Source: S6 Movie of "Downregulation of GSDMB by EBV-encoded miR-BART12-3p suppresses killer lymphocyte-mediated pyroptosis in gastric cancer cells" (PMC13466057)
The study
The authors co-culture human gastric cancer cell lines, with or without Epstein-Barr virus (EBV), with killer lymphocytes, and ask whether and how the cancer cells die, and what part the gasdermin-family protein GSDMB plays.

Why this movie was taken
It is the GSDMB overexpression condition; a separate movie shows the empty-vector control. AGS-EBV cells (AGS human gastric adenocarcinoma cells infected with recombinant EBV strain M81) were transfected with a plasmid expressing GSDMB isoform 3, pre-stained with calcein AM (green, a dye held in the cytoplasm of cells with intact membranes), and mixed with unstained NK-92MI cells (a human natural killer cell line; grey) at about 4 NK cells per cancer cell. Single panel: green fluorescence over a greyscale transmitted-light image. A green arrow labels a cancer cell and a white arrow an NK cell. The printed clock runs from about 13 s to 2 h 25 min; the methods state one image every 5 min, which does not fit the number of distinct frames. Scale bar 50 µm.

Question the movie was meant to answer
What happens to the shape and green signal of these cancer cells during co-culture with NK cells, and when?

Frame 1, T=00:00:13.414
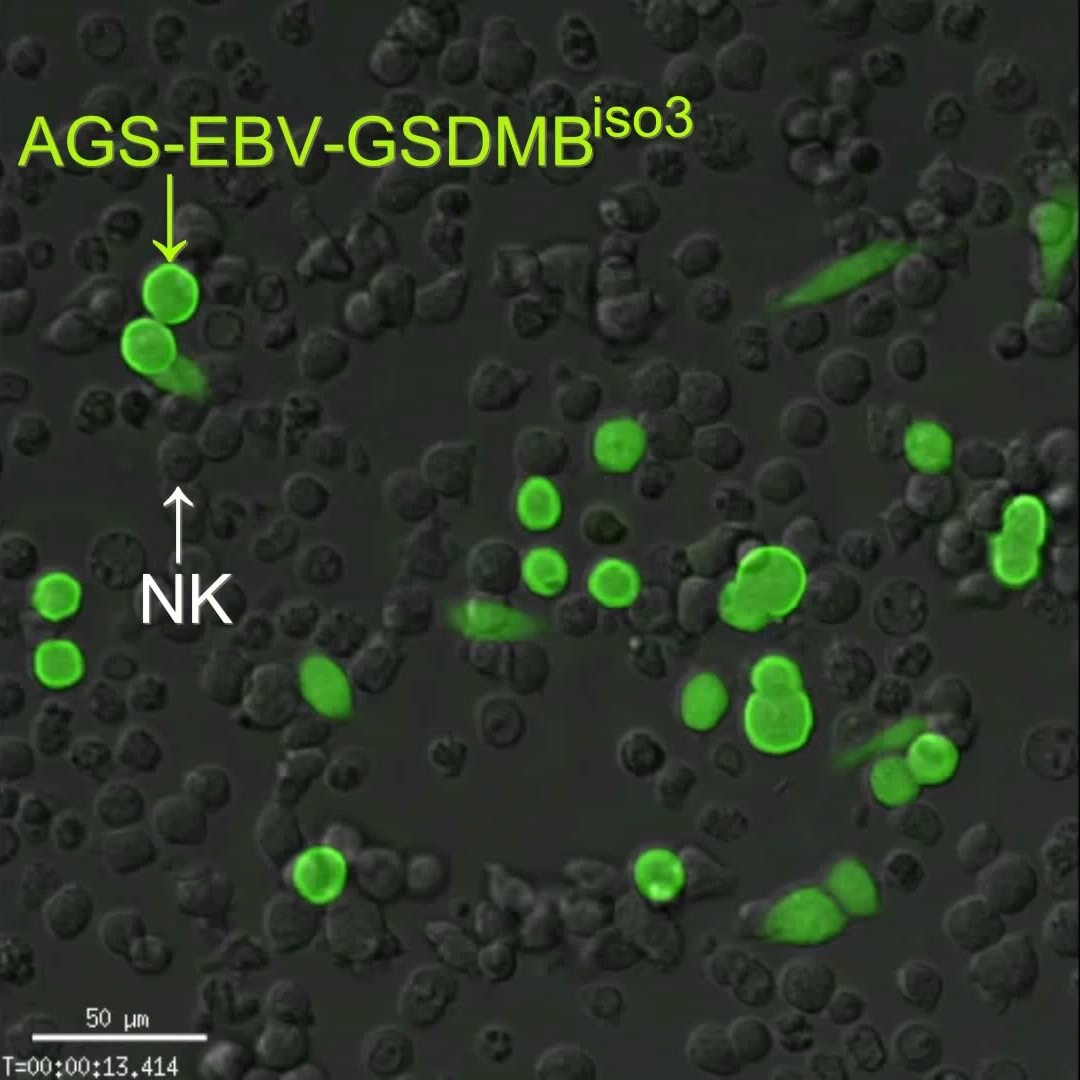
The system is a killing assay that pits NK-92MI cells against EBV-infected gastric cancer cells. In other work, an NK cell that recognises a target forms a tight contact and releases perforin and granzymes into it. Granzyme A can cut every GSDMB isoform, but only forms whose linker includes exon 6 then perforate the plasma membrane, so that the cell swells and lyses (pyroptosis). Isoform 3 has exon 6 in one numbering (PMC10154425), whereas the UniProt isoform 3 has a truncated linker (PMC10115629); which one this plasmid carries is not shown here. A pore-competent form should push NK attack toward lytic death. Calcein reports the outcome: esterases trap it in the cytoplasm, and it escapes once the membrane is breached. Calcein loss alone cannot separate gasdermin pores from perforin damage or later rupture, and it does not show which cells took up the plasmid.

At 13 s the two dozen or so cancer cells are still intact, each holding calcein within a sharp outline. Most are round, probably because they are only loosely attached, while a few are spread into spindles. The paired or two-lobed ones may be touching neighbours or dividing cells. Unstained cells, presumably mostly NK cells, surround them, and several already touch targets, although contact alone does not prove a killing synapse. No cancer cell is clearly ballooning, so this frame serves as the baseline.

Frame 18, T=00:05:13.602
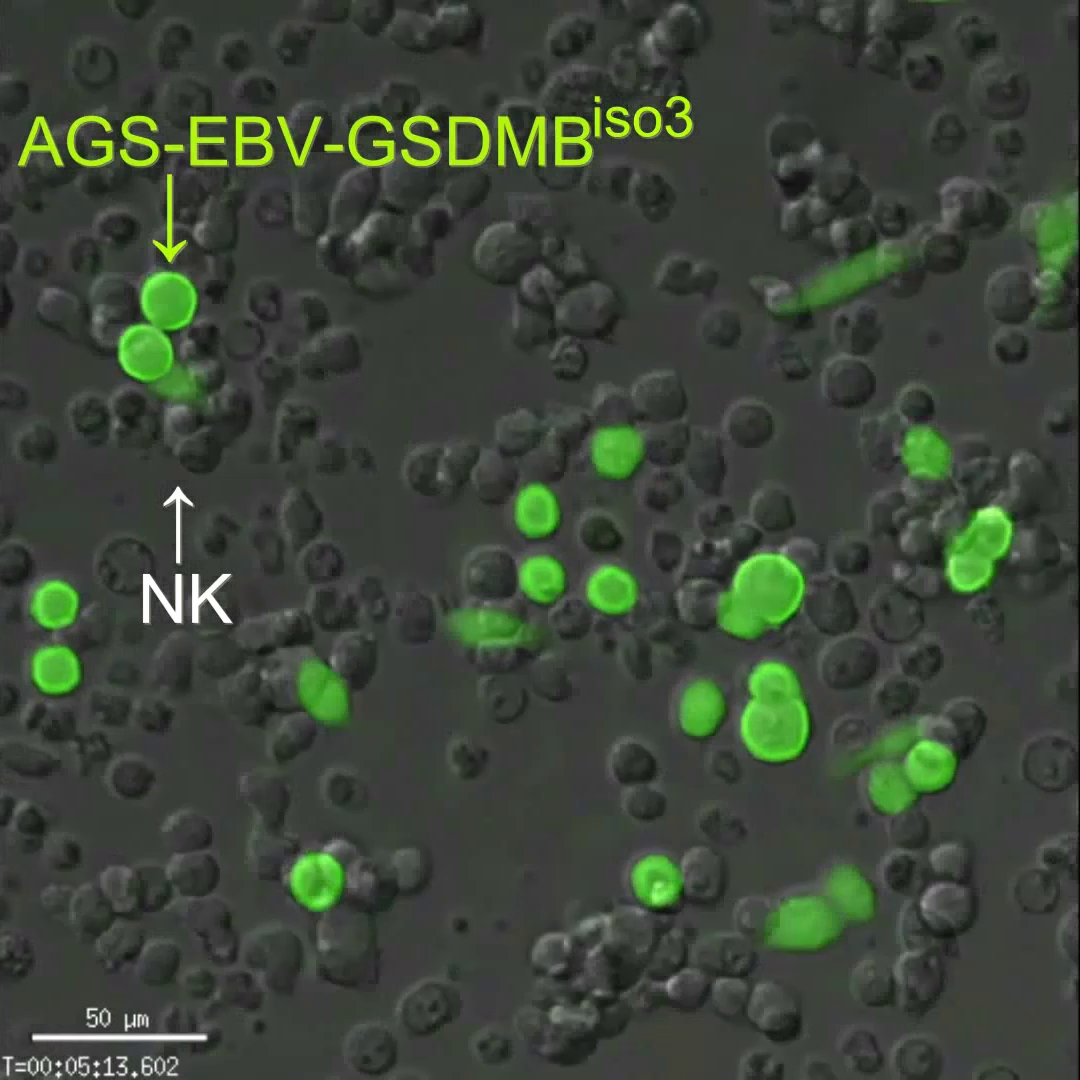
The NK cells are in the search-and-contact phase, and no cancer cell has yet lost its membrane barrier. In five minutes the unstained cells have rearranged widely, while nearly all the cancer cells hold their places. Unstained cells now crowd the labelled pair, the tip of a spindle-shaped cell and, most densely, the two-lobed cell at the far side of the field. That cell has tilted and shifted about 10 µm, probably pulled or pushed by the cells packed around it, and its nearby neighbour now has a less regular outline.

Unstained cells also clump where there is no stained target, and NK-92 cells are known to aggregate with one another, so clustering alone does not show target recognition. Every cancer cell still in view keeps its calcein, and none is clearly swelling. If granules have already been released at some contacts, the damage has not reached the point of dye loss.

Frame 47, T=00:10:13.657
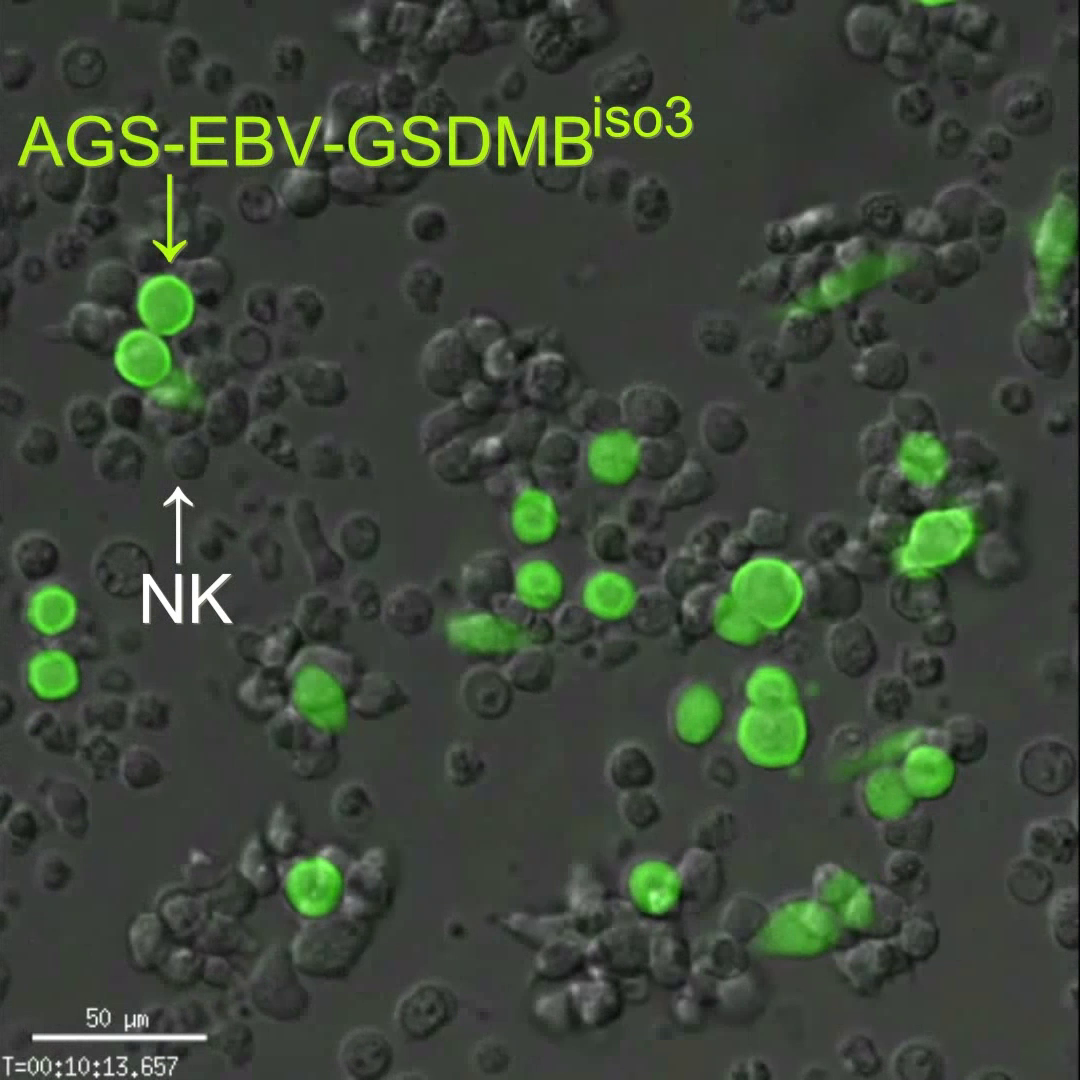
The NK cells are moving from scattered contacts to gathering around particular targets, yet every cancer cell still holds its calcein. Unstained cells now line the spindle-shaped cell along much of its length, ring the oval cell between the two isolated pairs, and press over the smaller cell of the lower two-cell group, whose signal looks indented where they overlap it. Many have become pointed or elongated, as crawling lymphocytes do, so active migration probably drives this gathering.

The crowded two-lobed cell has moved another 12 µm or so and turned into a compact, angular shape, while more weakly contacted cells keep smooth outlines and stay put. This suggests mechanical pulling or cortical contraction, though rotation could also hide the cleft between its lobes; its retained dye argues against a large membrane breach. A faint calcein-positive speck beside the other large two-lobed cell could be a shed fragment, but its origin is unclear. No clear ballooning is visible, so lysis has not visibly begun ten minutes in.

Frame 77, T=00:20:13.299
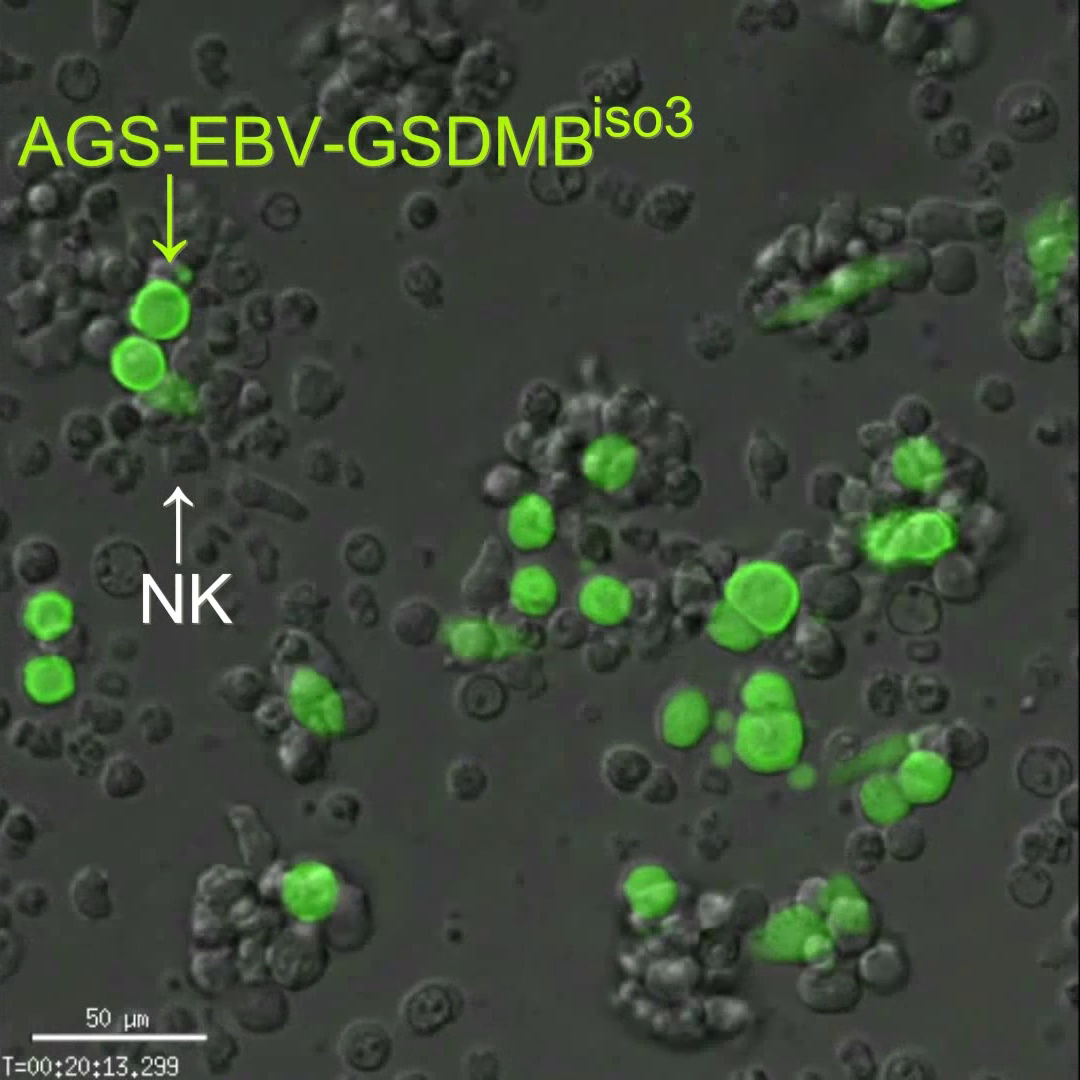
The first cancer cells are probably blebbing, though their main bodies still hold calcein. By 15 min, small calcein-filled bodies lie around the large two-lobed cell, and by 20 min three are distinct spheres about 5 to 8 µm across. A bud also appears beside the upper arrowed cell. Cytosol pushed into membrane blisters would look like this, whether gasdermin pores, perforin damage or cortical contraction caused it. The necks are not resolved, so they could be shed fragments, and the neighbouring oval cell could be the source of some. Few NK cells touch the two-lobed cell, so an earlier hit or NK-independent stress remains possible.

Elsewhere, NK cells close into a tight rosette around the upper cell of the central group. The crowded far-side cell elongates again and gains a ragged edge, so its earlier compact shape was reversible or partly rotation. No cell has clearly lost its dye, so large-scale rupture has not yet occurred.

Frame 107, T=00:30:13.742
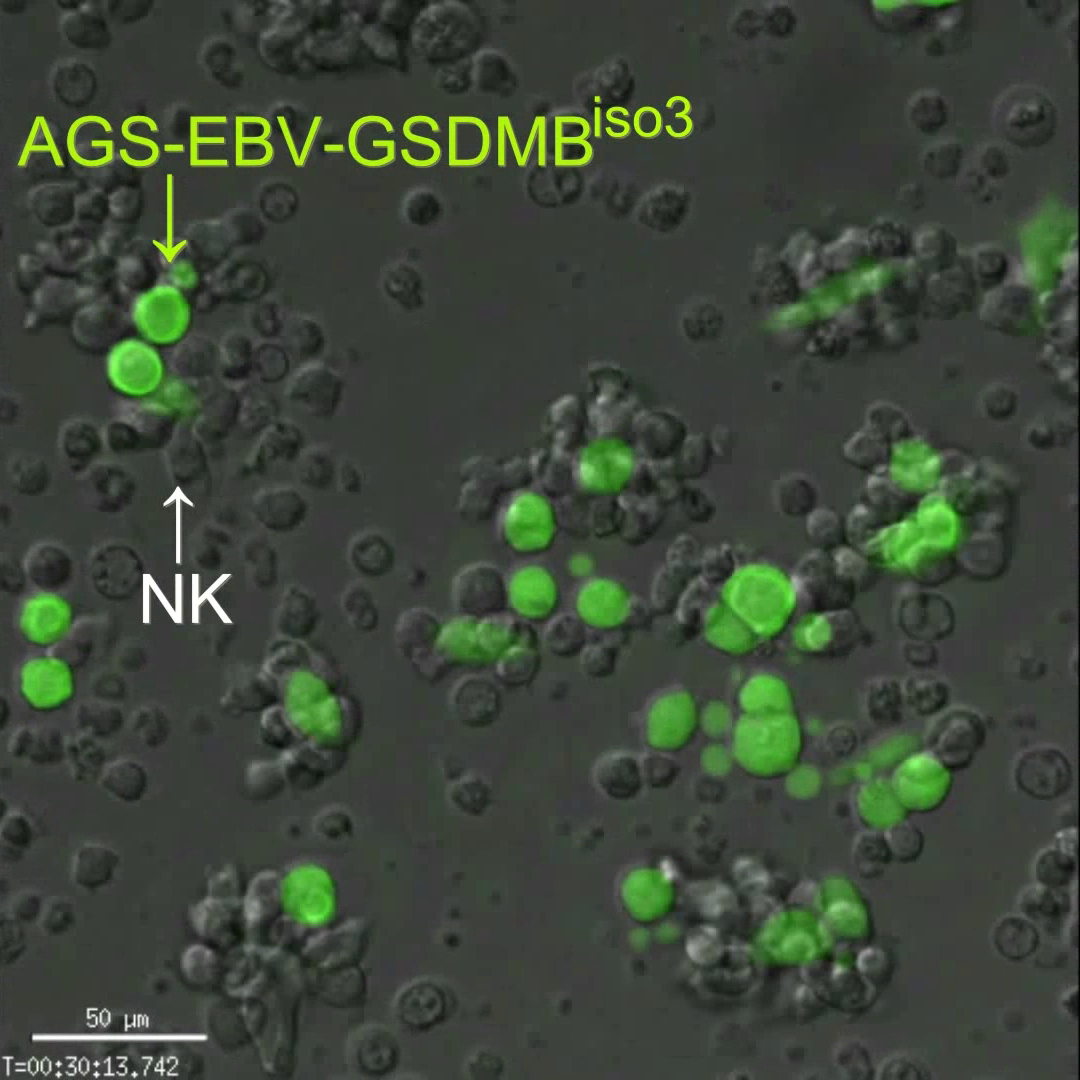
Blebbing is spreading to more cancer cells and the existing blebs are enlarging, while the main cell bodies still keep their calcein. The three spheres around the large two-lobed cell grow to about 9 to 10 µm, mostly by 25 min, and smaller ones join them. Growth favours blisters still fed by cytosol through unseen necks over inert debris, although detached vesicles with leaky membranes could also swell osmotically. New calcein-filled bodies appear beside the central group, the lower single cell and the thin spindle, and the upper arrowed cell's bud is larger.

The NK cluster under that lower cell has moved onto the neighbouring pair, leaving small fragments behind; this may be a delayed effect of earlier contact, but no killing synapse is resolved. A compact calcein-positive body also appears against unstained cells beside the largest pair, of uncertain origin. The parent cells do not clearly balloon, so any membrane damage still appears limited or local, and gasdermin pores are not yet distinguishable from other causes of blebbing.

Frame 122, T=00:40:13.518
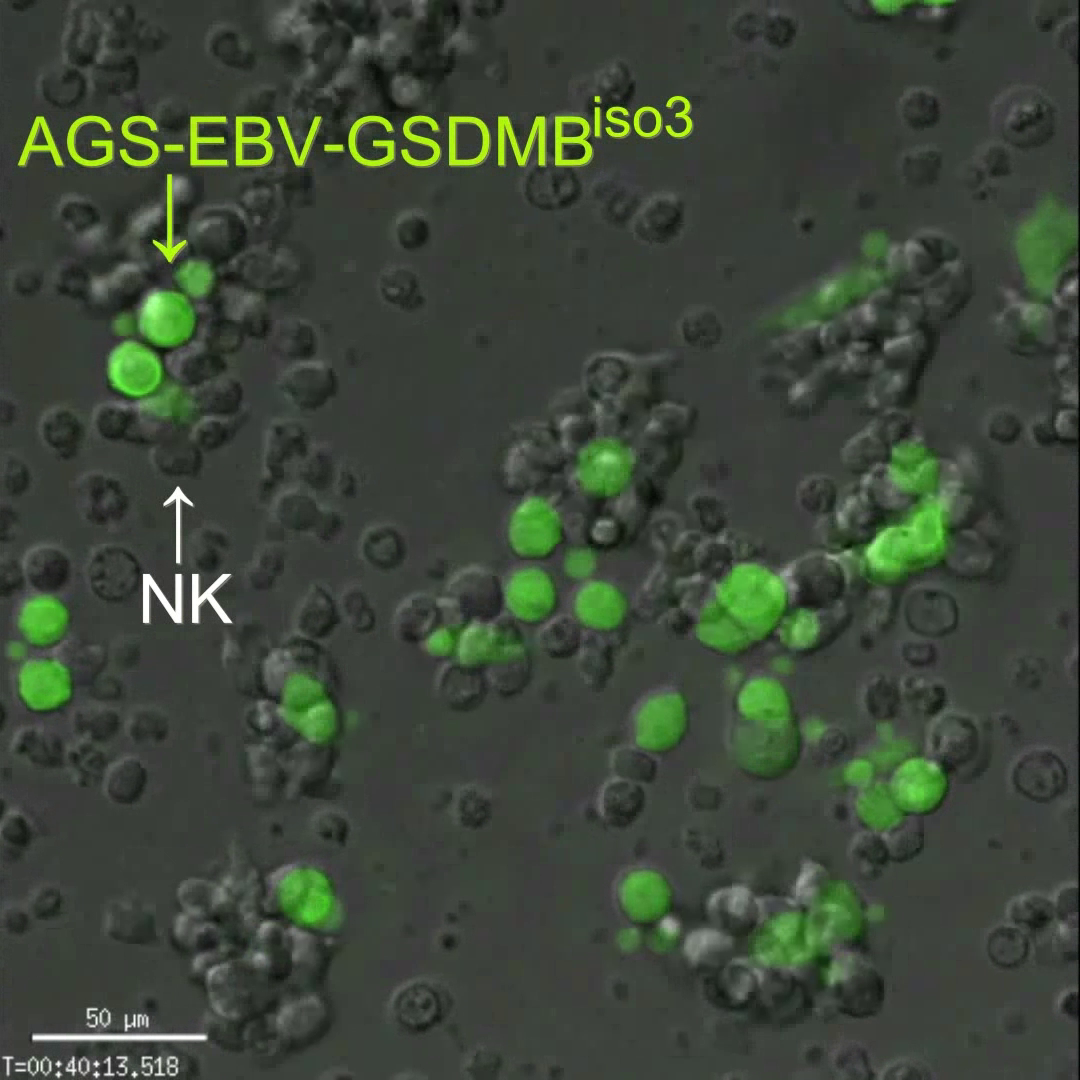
The first cancer cell has now lost its membrane barrier. The lower lobe of the large two-lobed cell still holds calcein at 35 min but is a dim ghost by 40 min, so most of its dye escapes within one five-minute interval. The three large spheres around it vanish over the same interval, while the neighbouring oval cell stays intact. This suggests they were blebs sharing the lower lobe's cytosol, and makes the oval cell a less likely source. The upper lobe stays filled, so the two lobes are probably separate cells, or at least sealed from each other.

The ghost keeps its outline without obvious ballooning, so permeabilisation follows about 20 min of blebbing. That sequence fits gasdermin pores, but also perforin damage or rupture of a bleb; few NK cells touch this target.

Blebbing also spreads: the upper arrowed cell's bud enlarges and another appears nearby, and new ones arise beside the isolated pair, the NK-lined spindle and the oval cell left of the central group.

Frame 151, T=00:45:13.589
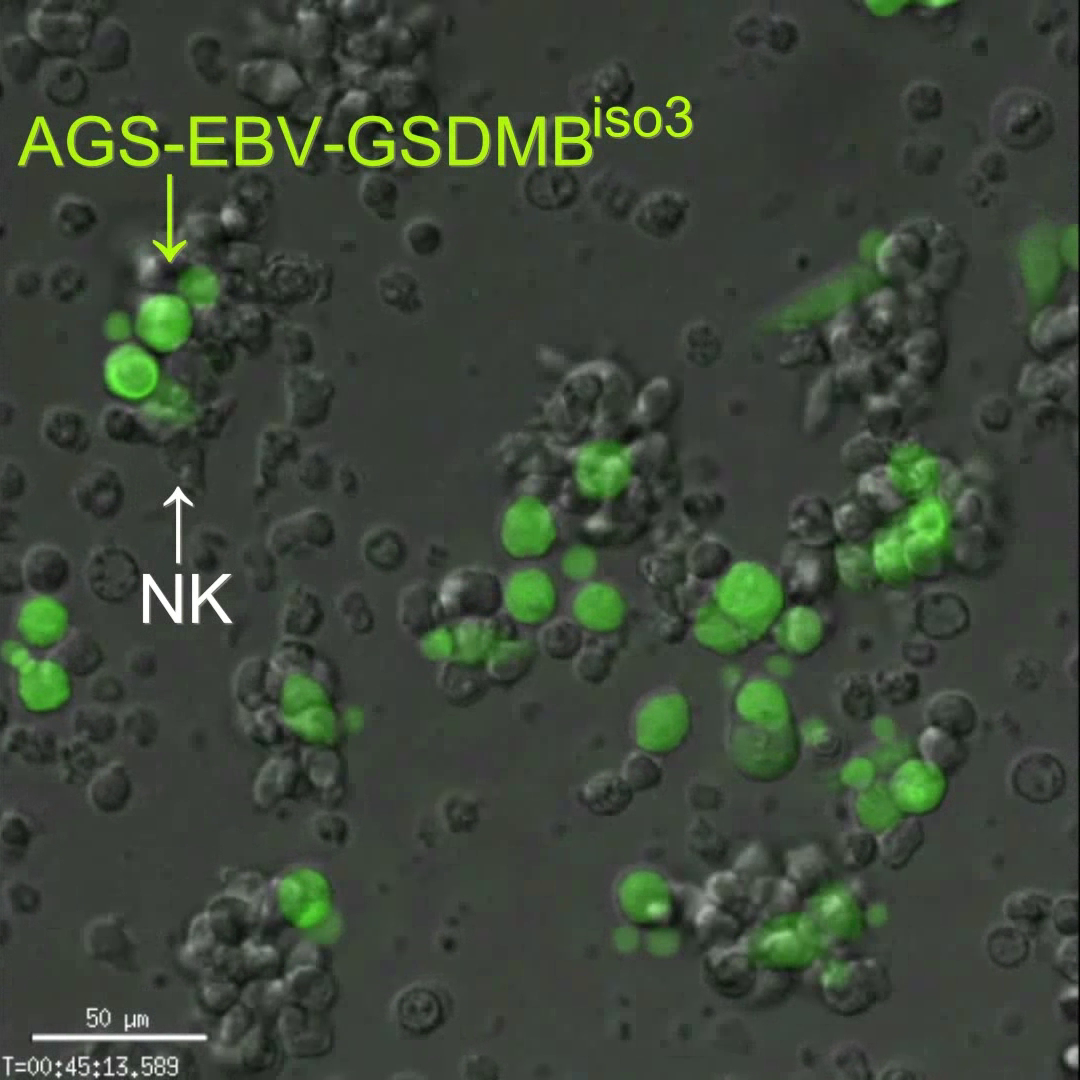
More cancer cells are now forming or enlarging blebs, but no second cell has clearly lost its membrane barrier. The buds beside the upper arrowed cell grow, the larger to about 11 µm. Those beside the NK-lined spindle, the oval cell left of the central group and the lower single cell also enlarge, as does the compact body next to the largest pair. The crowded far-side cell, still packed among unstained cells, changes from a continuous angular shape into several rounded bodies, including a dimmer one at its edge. This could be blebbing after NK attack, though overlapping neighbours or rotation could contribute.

The growing blebs retain calcein, so cytosol probably still feeds them under cortical pressure or osmotic swelling; pore type remains unresolved. The ghost cell dims little further, suggesting that its freely diffusing dye had already escaped and some signal is trapped or bound. Its neighbouring lobe stays filled, supporting a separate membrane compartment. So far, blebbing is widespread while lysis is rare and unsynchronised.

